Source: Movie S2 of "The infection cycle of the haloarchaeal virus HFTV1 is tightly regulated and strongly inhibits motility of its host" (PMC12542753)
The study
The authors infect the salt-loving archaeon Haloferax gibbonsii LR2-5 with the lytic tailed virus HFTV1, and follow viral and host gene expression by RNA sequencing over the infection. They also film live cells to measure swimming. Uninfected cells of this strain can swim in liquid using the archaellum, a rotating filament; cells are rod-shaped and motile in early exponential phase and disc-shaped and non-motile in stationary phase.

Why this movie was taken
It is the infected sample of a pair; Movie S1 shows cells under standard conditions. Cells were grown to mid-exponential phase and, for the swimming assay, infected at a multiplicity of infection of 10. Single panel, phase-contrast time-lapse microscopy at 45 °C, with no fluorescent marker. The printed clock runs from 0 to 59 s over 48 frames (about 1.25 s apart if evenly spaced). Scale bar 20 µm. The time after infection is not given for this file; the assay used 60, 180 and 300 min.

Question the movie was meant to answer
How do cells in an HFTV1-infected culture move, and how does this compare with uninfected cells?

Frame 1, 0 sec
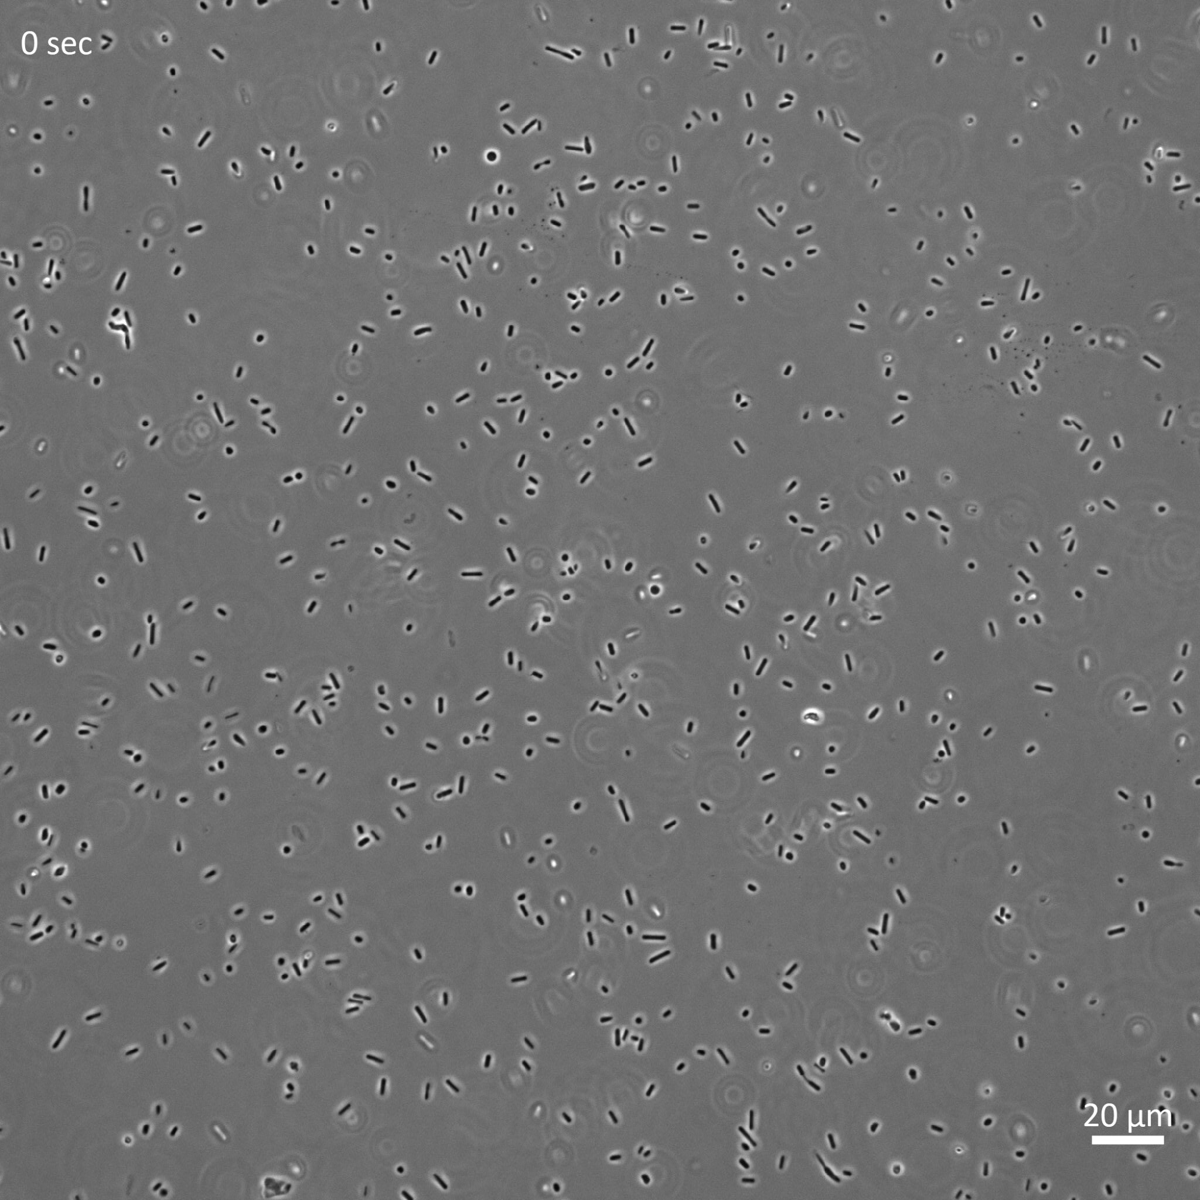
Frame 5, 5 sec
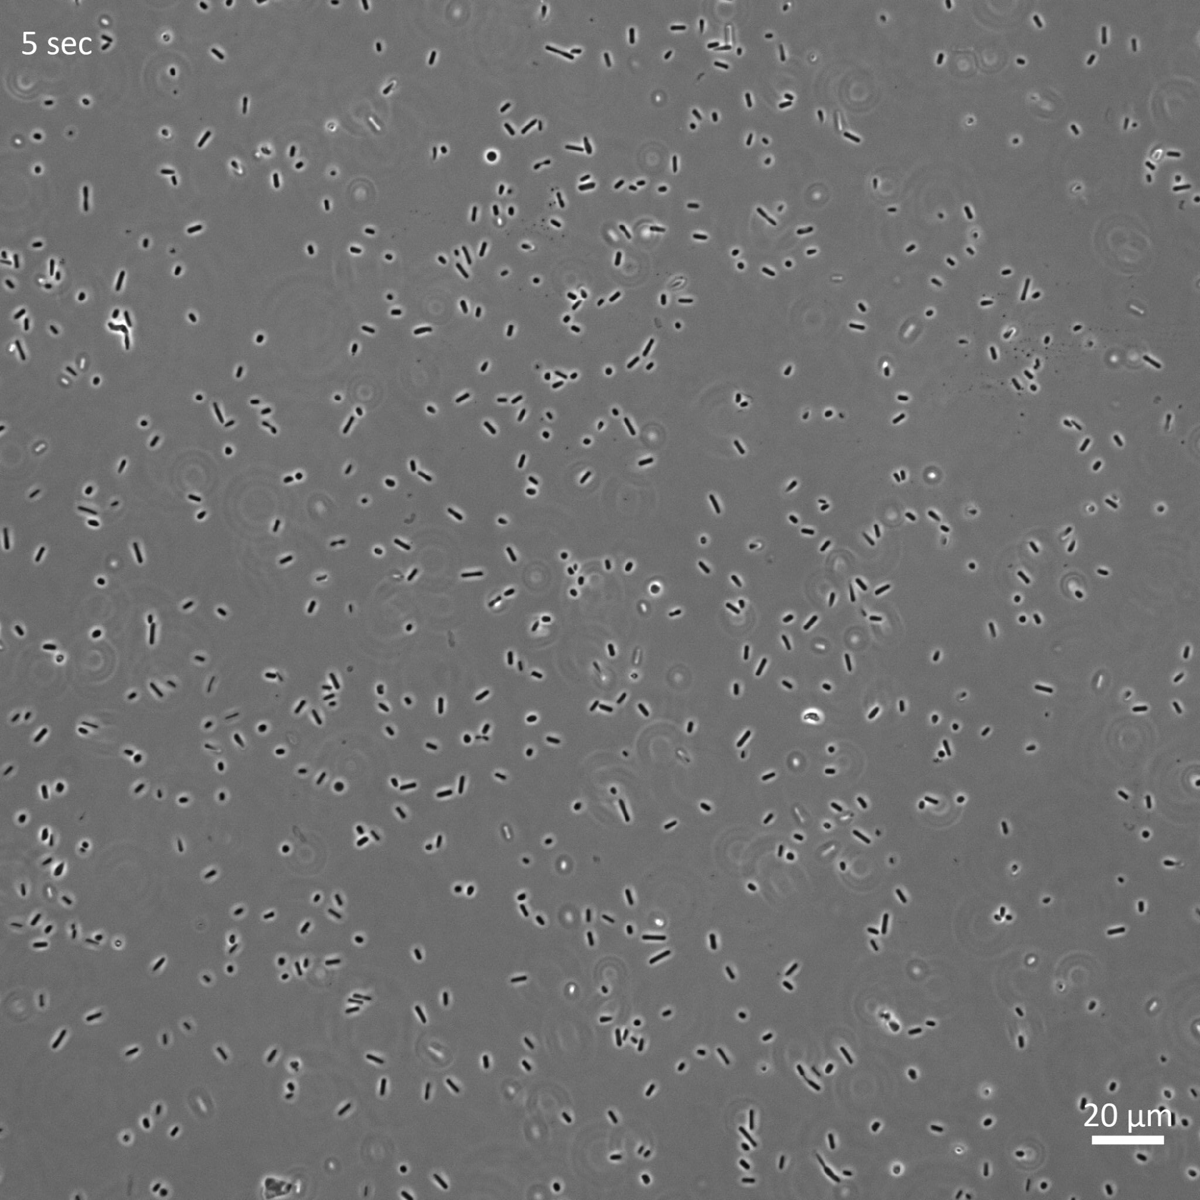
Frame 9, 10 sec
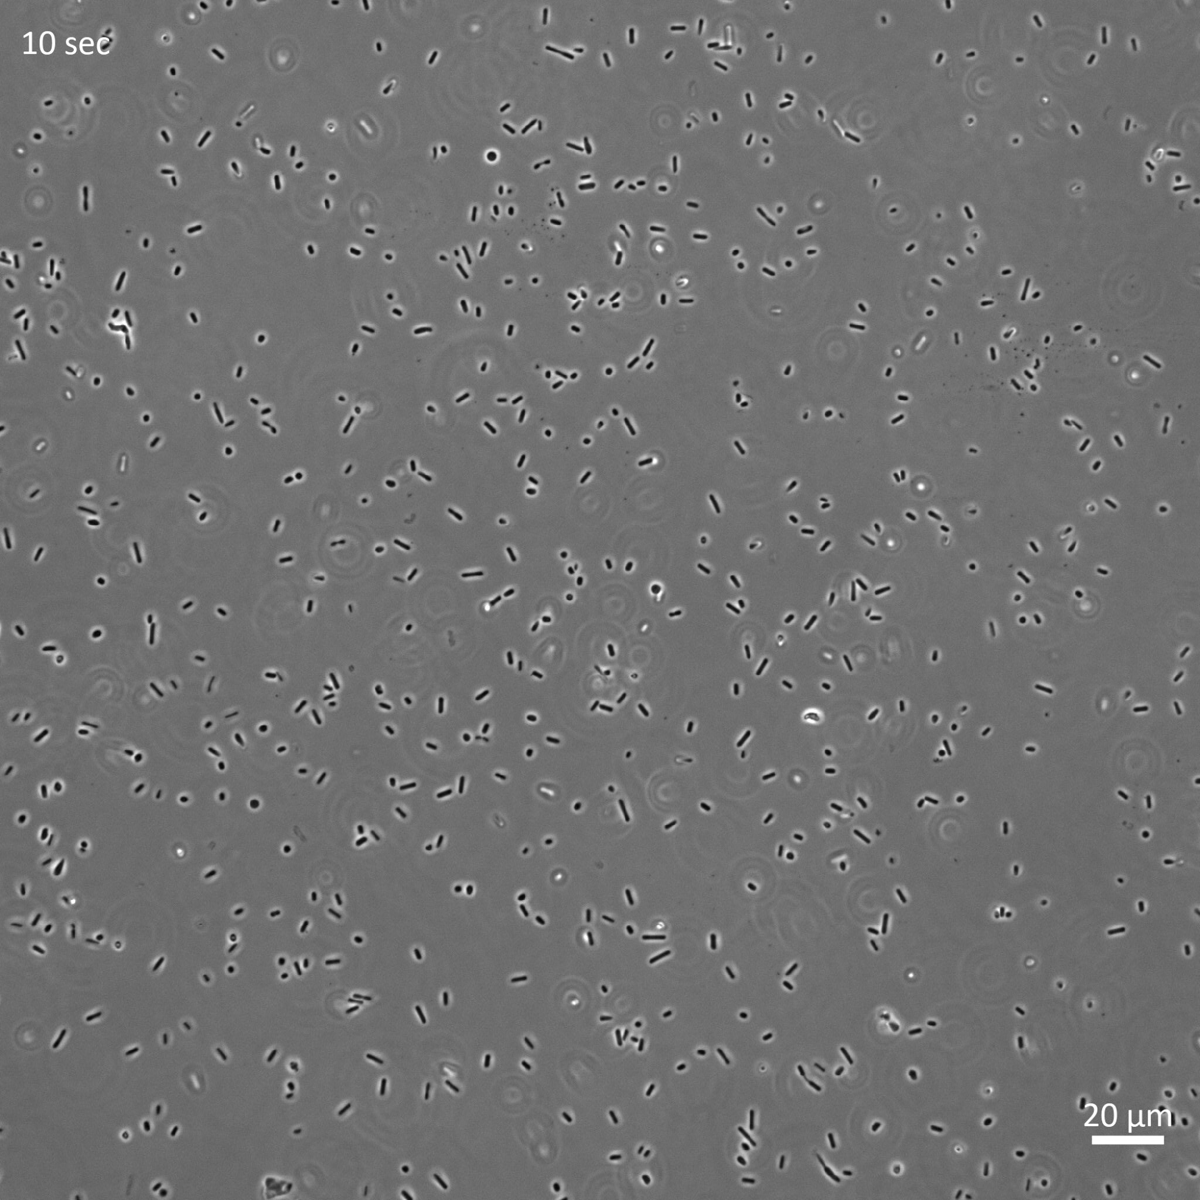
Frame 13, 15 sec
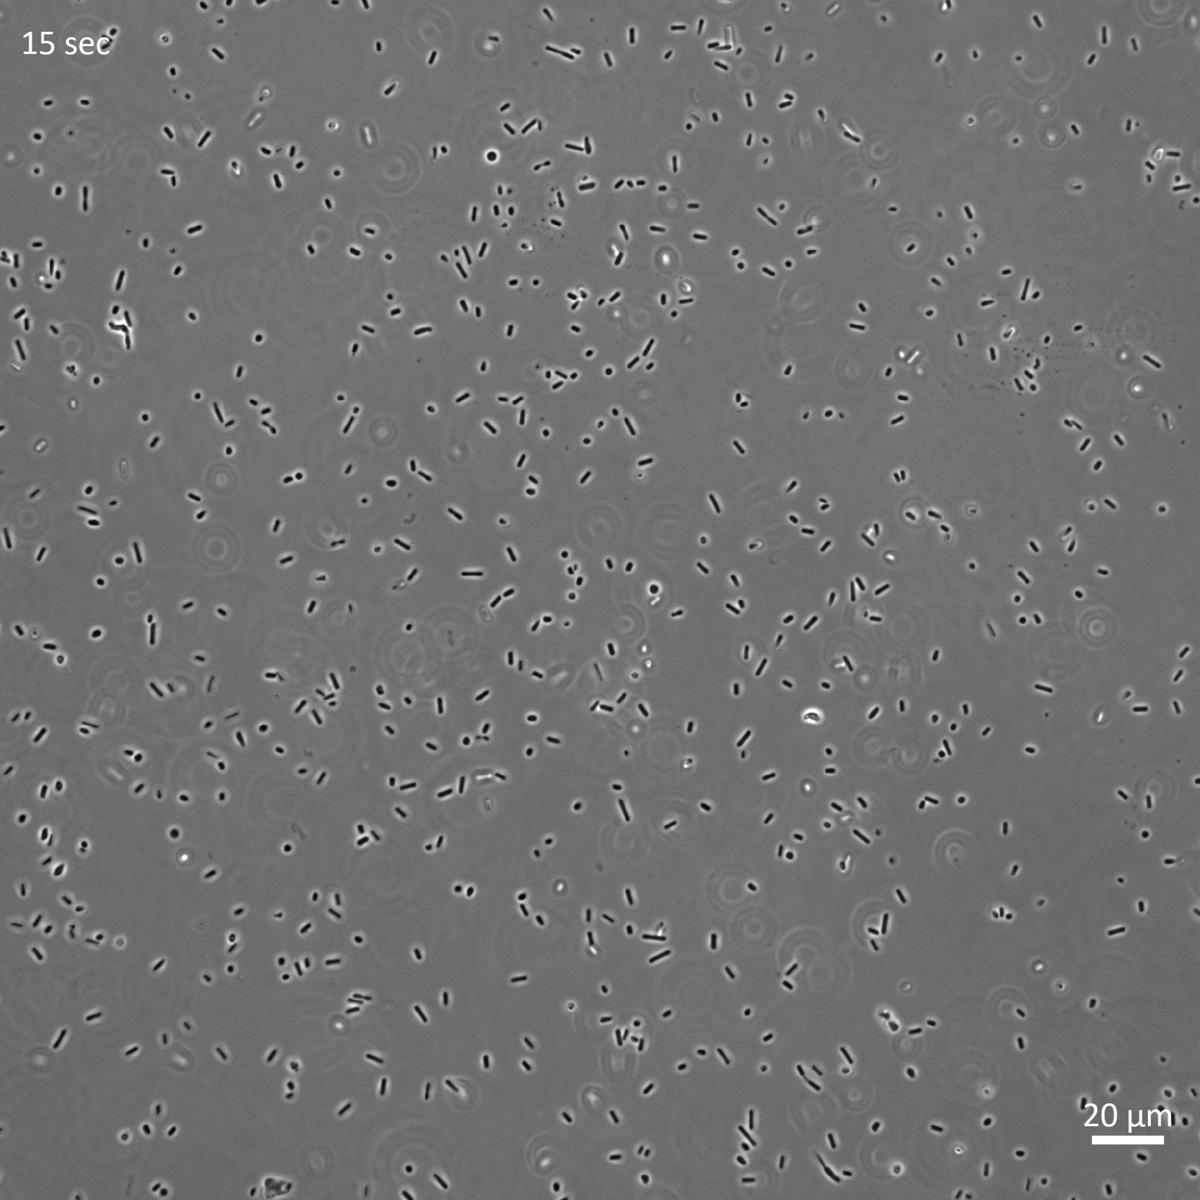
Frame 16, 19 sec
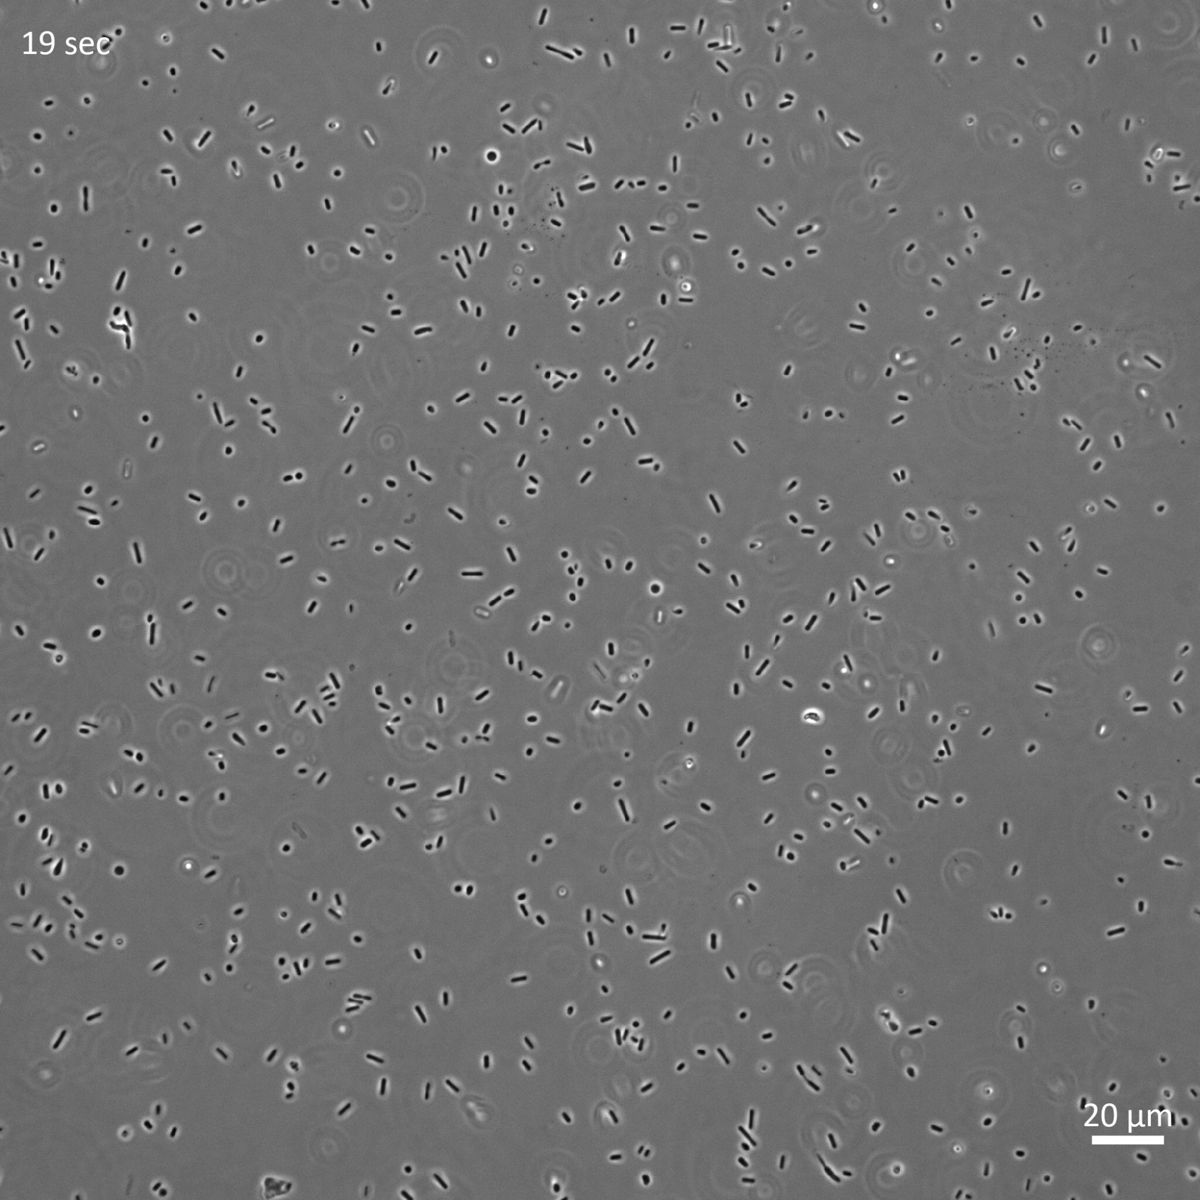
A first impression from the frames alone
The remaining swimmers move at near-normal speed, suggesting an all-or-none loss of motility. Seen: swimming is rare, but many tracked swimmers run at about 5–10 µm/s, and only a few are slow (about 2–4 µm/s). The published uninfected mean cited in the notes is 6.5 µm/s. Inference: if the virus drained energy gradually and evenly, most cells should swim slowly. A small near-normal group beside a large still group fits a switch in each cell, such as archaellum loss, a motor stop or attachment, or a subset that escaped or delayed infection. Slow swimmers are easily hidden in the drift, so the apparent gap may be partly a detection bias.

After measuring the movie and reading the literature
Most infected-culture cells stuck; few still swim
Five hours after a virus was added, about 500 of 600 in-focus archaea stayed fixed in place, 154 of 185 tracks of loose cells mostly just drifted, and 31 tracks looked like swimming at roughly the speed of uninfected cells, but the film cannot show whether each cell stopped swimming in one step.

The first reader proposed that the rare swimmers in an HFTV1-infected culture move at near-normal speed, so motility is lost in an all-or-none way. The tests that would decide this, a time series and an infection label in the same cells, do not exist here. What follows describes one infected film at 5 h and one control film.

The infected film holds three kinds of cell. About 502 of 598 in-focus objects (84%) still have a cell within 0.85 µm of the same place 59 s later; the control is at chance. These cells neither diffuse nor join the 0.8 µm/s drift of their suspended neighbours, so I infer that they are held on the glass. Of 185 suspended tracks, 154 mostly drift and 31 look like swimmers, with a median of 3.5 µm/s.

The swimmers need caution. Shuffled frames produce about 18 false ones, mainly slow: 10.5 against 13 seen at 1.5-3 µm/s. At 5-7 µm/s there are 7 against 0.5 expected, so the fast group is real, as image strips confirm. Some slow swimmers are also real by eye, others doubtful. Injected test cells show slow cells are not selectively missed, but 10 µm/s cells are.

Control swimmers have a median of 2.5 µm/s over 738 tracks. The infected excess disappears in the longest tracks (2.4 in 7 tracks against 2.6 in 239), and the detectors were not identical. I therefore claim only that the remaining swimmers are not detectably slower. The reader's 5-10 µm/s is too high: 8 of 31 exceed 5.

The switch is not shown. The data cannot say whether speeds have a gap, cells that slow at different times would look the same late on, and the published 60 min distribution is broad. Stillness also has more than one source. In one clear event a rod swimming at up to 4.8 µm/s becomes fixed within about one frame and stays so; no second was found. Drifting cells point to lost propulsion as well, in line with the fall in archaellum transcripts.

Fig 8 of the source already plots the near-zero mass and fast tail, without discussing them. What is left is the split of the still group into fixed and drifting cells. Whether infection causes fixation is untested: the control may be focused at another height. The next step is to score fixed, drifting and swimming cells in matched dishes at the glass, over time, with a viral label.

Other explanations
1) All-or-none motor switch per cell (0.25). For: swimmers not detectably slower than control; two Gaussians fit infected speeds better than one (BIC 481 vs 678). Against: any heavy tail gives that BIC; attachment gives the same picture; slow swimmers are present in strips; one time point.
2) Uniform slowing of all cells as the sole process (0.1). For: published mean falls from 2.2 to 0.4 µm/s. Against: 7 tracks at 5-7 µm/s vs 0.5 by chance.
3) Staggered slowing at different times (0.35). Not excluded; the broad 60 min violin fits it.
4) Fixed majority caused by settling, focal plane or dish time rather than virus (0.4 for a large part). The infected film is focused on a plane of fixed cells; control in-focus count varied from 99 to 448, so planes may differ. No control film at the glass was available.
5) Never-infected cells at MOI 10 (0.1 by simple chance). Poisson predicts about 0.03 of 600 cells; resistant or late-infected cells remain possible.
6) Tracking artefact. Rejected for the 5-7 µm/s group (image strips, null); not rejected for many slow tracks or for the single 8.4 µm/s track by count alone.

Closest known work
Nearest: PMC12542753 (source; opened). Same strain, virus, assay and time; Fig 8 already plots the near-zero mass and thin fast tail. Left as new: separating the still group into fixed and drifting cells, and one filmed capture of a swimmer.
PMC7921747 (opened at passages): uninfected LR2-5 averages 6.5 µm/s; no virus.
PMC9973310 (opened at passages): fast, synchronous adsorption, latency about 6 h, resistant mutants; no motility measurement in the passages read.
PMC9069135 (opened at passages): under heat most B. subtilis are immobilised on the surface while a fraction stays highly motile; similar pattern, different cause.
PaP3, SW1 and ϕAFP1 phages repress motility genes, as cited by the source; not opened.
PMC7980383, PMC6502432 (search abstracts only): uneven infection among algal cells; not about swimming.

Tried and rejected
Low-threshold tracking mixed static jitter with movers. A 2.7 µm/s peak in displacement histograms was judged likely halo side-lobes of fixed cells; the segmented infected version was too noisy. A long script returned nothing and was split into checks. 'Infected swimmers are faster than control' (p = 0.001) rejected: it vanishes at 12 or more points, detectors differ, and tracks are not independent cells. Bimodality as proof of a switch rejected, as is a proven absence of a gap: 13 tracks at 1.5-3 µm/s vs 10.5 false ones. Search for further stop/start events found only the one. Not run: identical dark-only tracking of both films. Searches for phage effects on single-cell swimming found no closer paper.

